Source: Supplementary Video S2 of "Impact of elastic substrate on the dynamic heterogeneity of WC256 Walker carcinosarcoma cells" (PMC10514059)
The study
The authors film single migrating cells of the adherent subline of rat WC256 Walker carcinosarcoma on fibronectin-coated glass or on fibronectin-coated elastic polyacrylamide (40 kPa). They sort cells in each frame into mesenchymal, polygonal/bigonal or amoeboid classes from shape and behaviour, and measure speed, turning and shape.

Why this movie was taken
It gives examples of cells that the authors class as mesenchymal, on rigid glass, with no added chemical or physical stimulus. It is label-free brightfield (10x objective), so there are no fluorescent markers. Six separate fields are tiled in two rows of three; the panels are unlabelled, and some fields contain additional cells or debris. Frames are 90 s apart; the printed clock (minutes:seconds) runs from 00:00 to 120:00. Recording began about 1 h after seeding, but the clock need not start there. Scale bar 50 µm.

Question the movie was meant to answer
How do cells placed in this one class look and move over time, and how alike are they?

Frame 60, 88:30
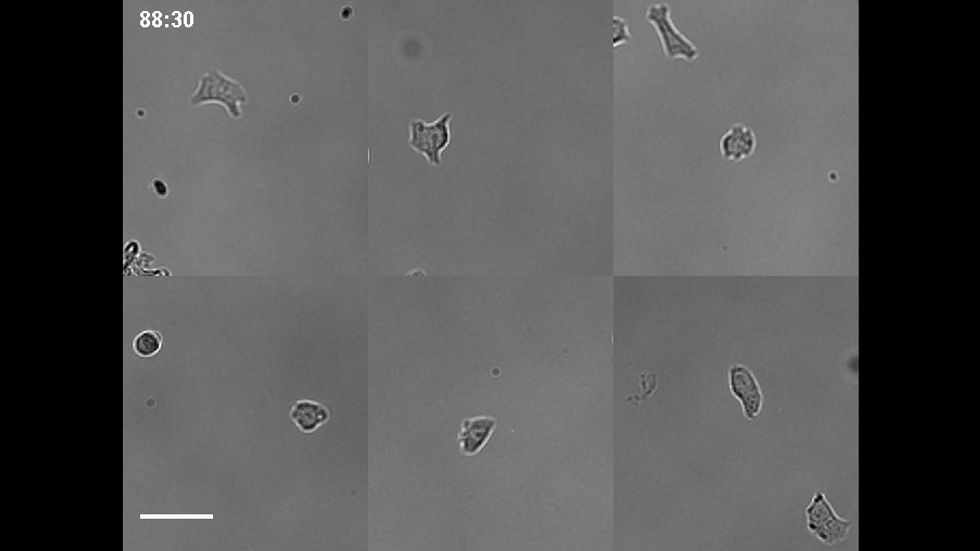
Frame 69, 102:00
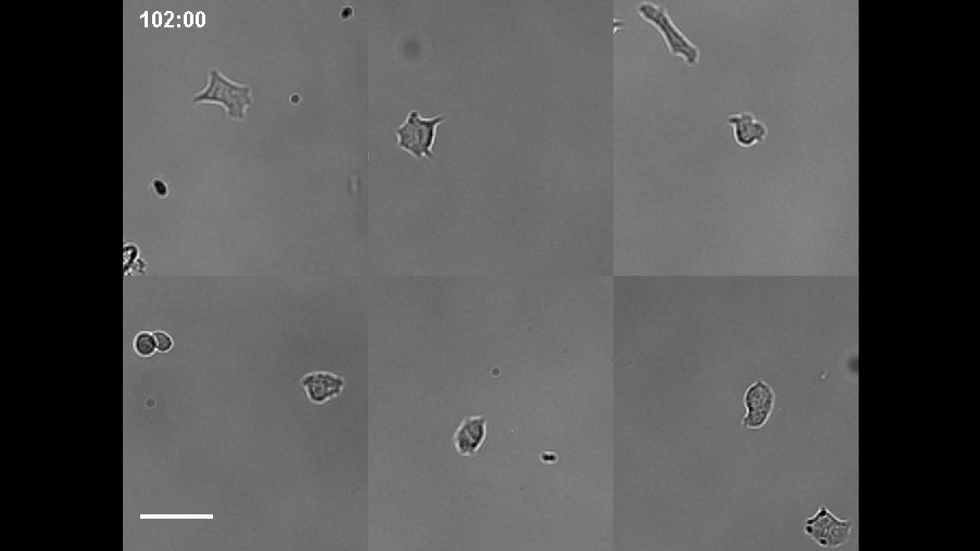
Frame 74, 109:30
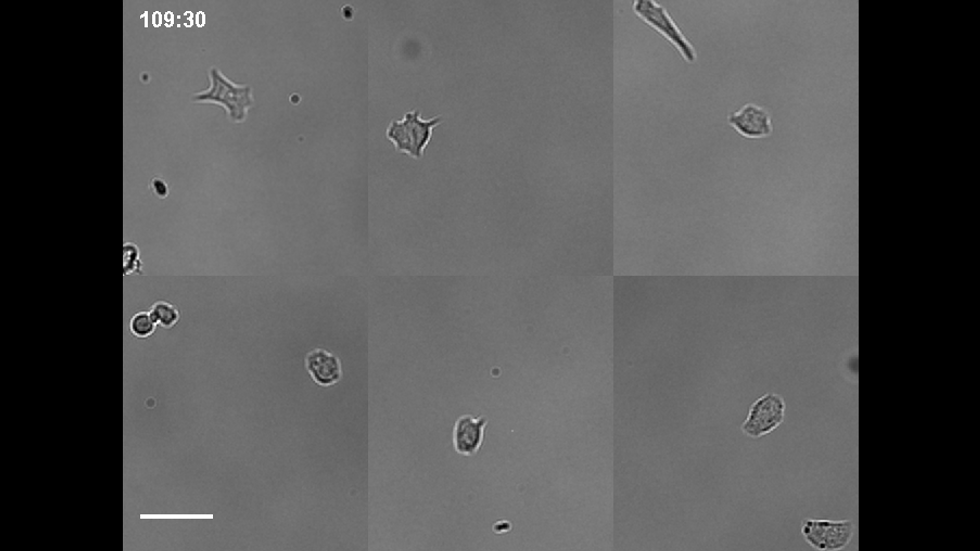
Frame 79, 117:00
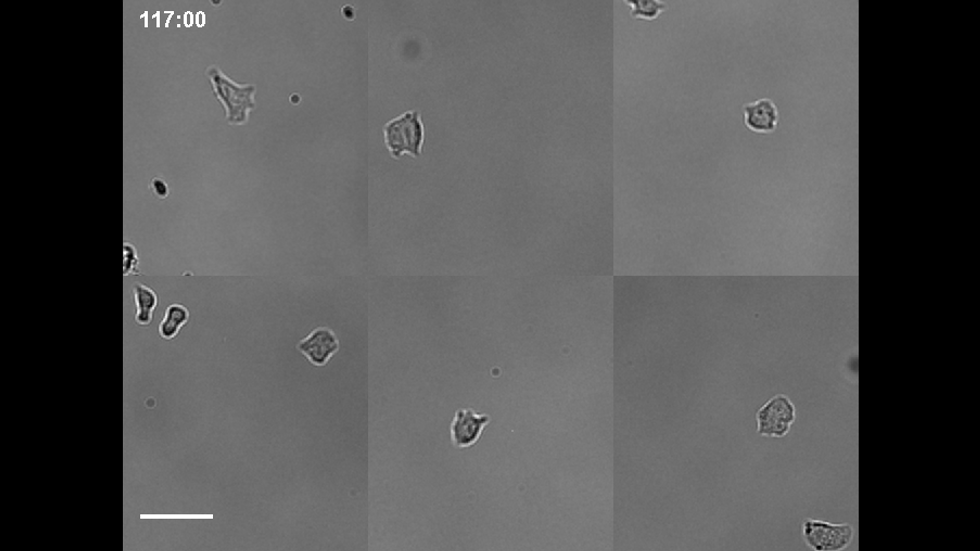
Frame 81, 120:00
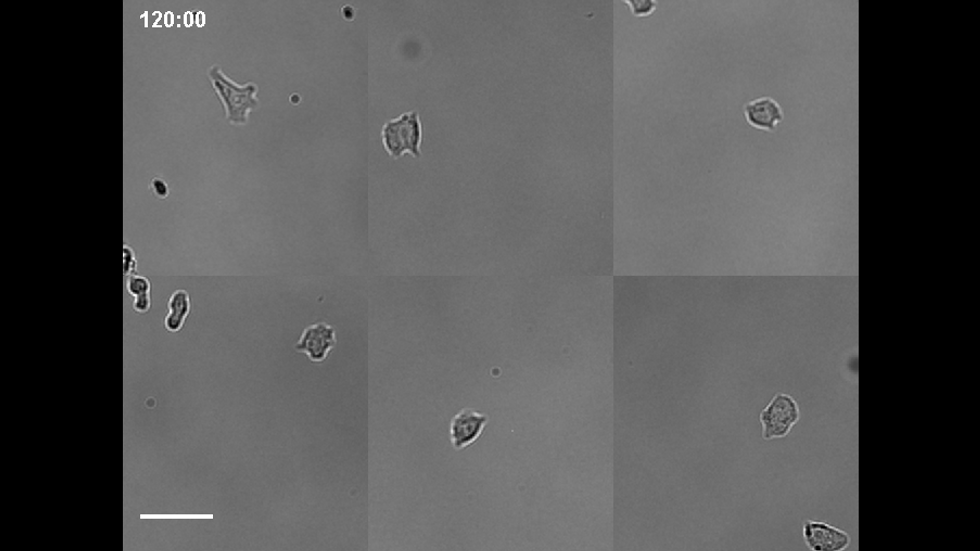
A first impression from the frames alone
Likely newborn daughters take up a waisted, amoeboid-like crawling form on the glass where their mother was an adherent spindle. Seen: a pointed spindle (30:00) becomes a sphere of about 20 µm (33:00), two-lobed at 54:00, then two bodies of about 16 µm. Two 16 µm spheres hold about the same volume as one 20 µm sphere, which supports division over two cells meeting. By 115:30 two separate, similar-sized, waisted cells are present, and both keep a waist while moving roughly 2.5 µm/min to 120:00. This is faster than all featured cells except the crawler in its fastest spells. Inference: exit from mitosis, when adhesions have been dismantled and cortical contractility is high, may be a natural entry point into an amoeboid-like mode without any change in substrate or added stimulus. If so, cell-cycle phase would contribute to the mix of migration classes. Weak attachment with drift, or an inherited low-adhesion state of the mother (already thick and little spread), could also explain it.

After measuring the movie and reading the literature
Newborn cancer cells crawl off in waisted form
In one filmed event a spread tumour cell rounded up and very probably divided, its two daughters stayed as loose balls for about 50 minutes and then both crawled away as small, mildly waisted cells, but in the only other clear division found in the paper's movies neither daughter was seen to do so.

Limits first. This is one division, the mechanism cannot be tested without markers, and the only other clear division in the paper's movies did not repeat it: 1 of 2 divisions, 2 of 4 daughters.

The event itself is there. In the lower-left field a pointed, attached bystander rounds at 31.5-33 min, elongates at 52.5 min and furrows at 54-55.5 min. The sphere was about 19-20 um; the stacked daughters project as about 17 um, an upper limit for each. There is no chromatin label and the second body appears beside the crop edge, so division is a strong inference.

The daughters do not start crawling on leaving mitosis. They stay smooth spheres, rolling over one another, for about 50 min. One protrudes at 103.5 min, the other at about 111 min; from 115.5 min both move apart as two-lobed or club-shaped cells. Four steps are 2.6-3.0 um/min with no stage drift, above the amoeboid upper quartile on glass of 2.19 but within the plotted range. All steps point up the field and flow was not tested separately, though shapes change every frame.

The waist is visible but measures weakly: below 0.85 in 2 of 6 daughter-frames, against 5 of 7 for the authors' blebbing cell, and a featured mesenchymal crawler reaches it in 53% of frames. A coarser mask finds none. Areas are smaller and elongation mostly higher than the paper's amoeboid medians. Calling these cells amoeboid therefore rests on appearance and behaviour over four frames.

Whether mitotic exit caused the mode cannot be told. The long quiet stage speaks against contractility passing straight into crawling. In Video S3 a daughter flattens about 38 min after its furrow while its sister stays round. Another S2 bystander becomes lobed and poorly spread and re-spreads with no division seen. The simplest account is a delayed, loosely attached stage in which these two cells used a form the line is known to have.

The paper excludes divisions and says cells keep a similar morphology before and after; this pair departs from that during the minutes filmed. Figs 1, 2, 3 and 5 were viewed; Figs 4 and 6 were not. The nearest paper opened reports fast migration for about three hours after mitosis in embryonic skin mesenchyme. What is left as new is one case, worth scoring across the authors' full 4 h recordings.

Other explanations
1) Low adhesion of this cell or place, division incidental (about 25%). For: mother compact and bright-edged; another S2 bystander retracts to a lobed, poorly spread form at about 46-57 min and is spread by about 70 min with no division seen. Against: mother was attached and pointed for 30 min.
2) Division as a frequent entry to a lasting amoeboid state (about 10%). For: both daughters here; speed fits the class. Against: 1 of 2 divisions, fate unknown, long delay.
3) Two cells meeting (about 4%). For: second body first appears beside the crop edge, and the summed volume is somewhat above the mother's. Against: elongation then furrow at 52.5-55.5 min, smaller bodies afterwards.
4) Fluid drift (about 1%). For: all four measured steps of both daughters point up the field, and a fixed speck tests stage drift only, not flow; loose particles in this field were not tracked. Against: shapes and protrusions change every frame.

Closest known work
Nearest: PMC10553821 (opened, passages): newly divided embryonic skin mesenchymal cells migrate fast for about 3 h after mitosis, then slow. Same: motility depends on time since division. Differs: tissue, WNT-dependent, no switch to amoeboid shape in the passages returned.
PMC10514059 (source, opened): same cells, shape and spontaneous transitions; divisions excluded.
PMC10104879 (opened, passages): weakened integrin-matrix adhesion in mitosis, daughters re-adhere and spread; fits the loose stage.
PMC4749172 (opened, passages): blebbing and lamellipodial WC256 sublines; no passage on division returned.
PMC4328143 (abstract opening only): raised cortical contractility switches cells to stable-bleb motion.
Left as new: one filmed case of two daughters of an adherent WC256 cell crawling in a waisted form on unchanged glass after a 50 min delay.

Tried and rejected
Misplaced crops (and the upper-right crop of) discarded. Failed or could not be run: individual tracks before frame 79 (segmentation did not split the pair); tracking of loose particles as a flow test; three of six featured cells for speed; fate after 120 min; any marker-based test. Maximum speeds of the lower-middle and lower-right cells were segmentation jumps. S3 panel A lower-left bystander (frames 103-148) gives two round bodies with a tube-like process and no clean mitotic sphere: odd division or two stacked cells, not counted. S3's legend does not name its substrate. Nine literature searches, title/abstract and open access only, found no amoeboid daughters of mesenchymal mothers on 2D; this replaces the count of eight in the first draft.

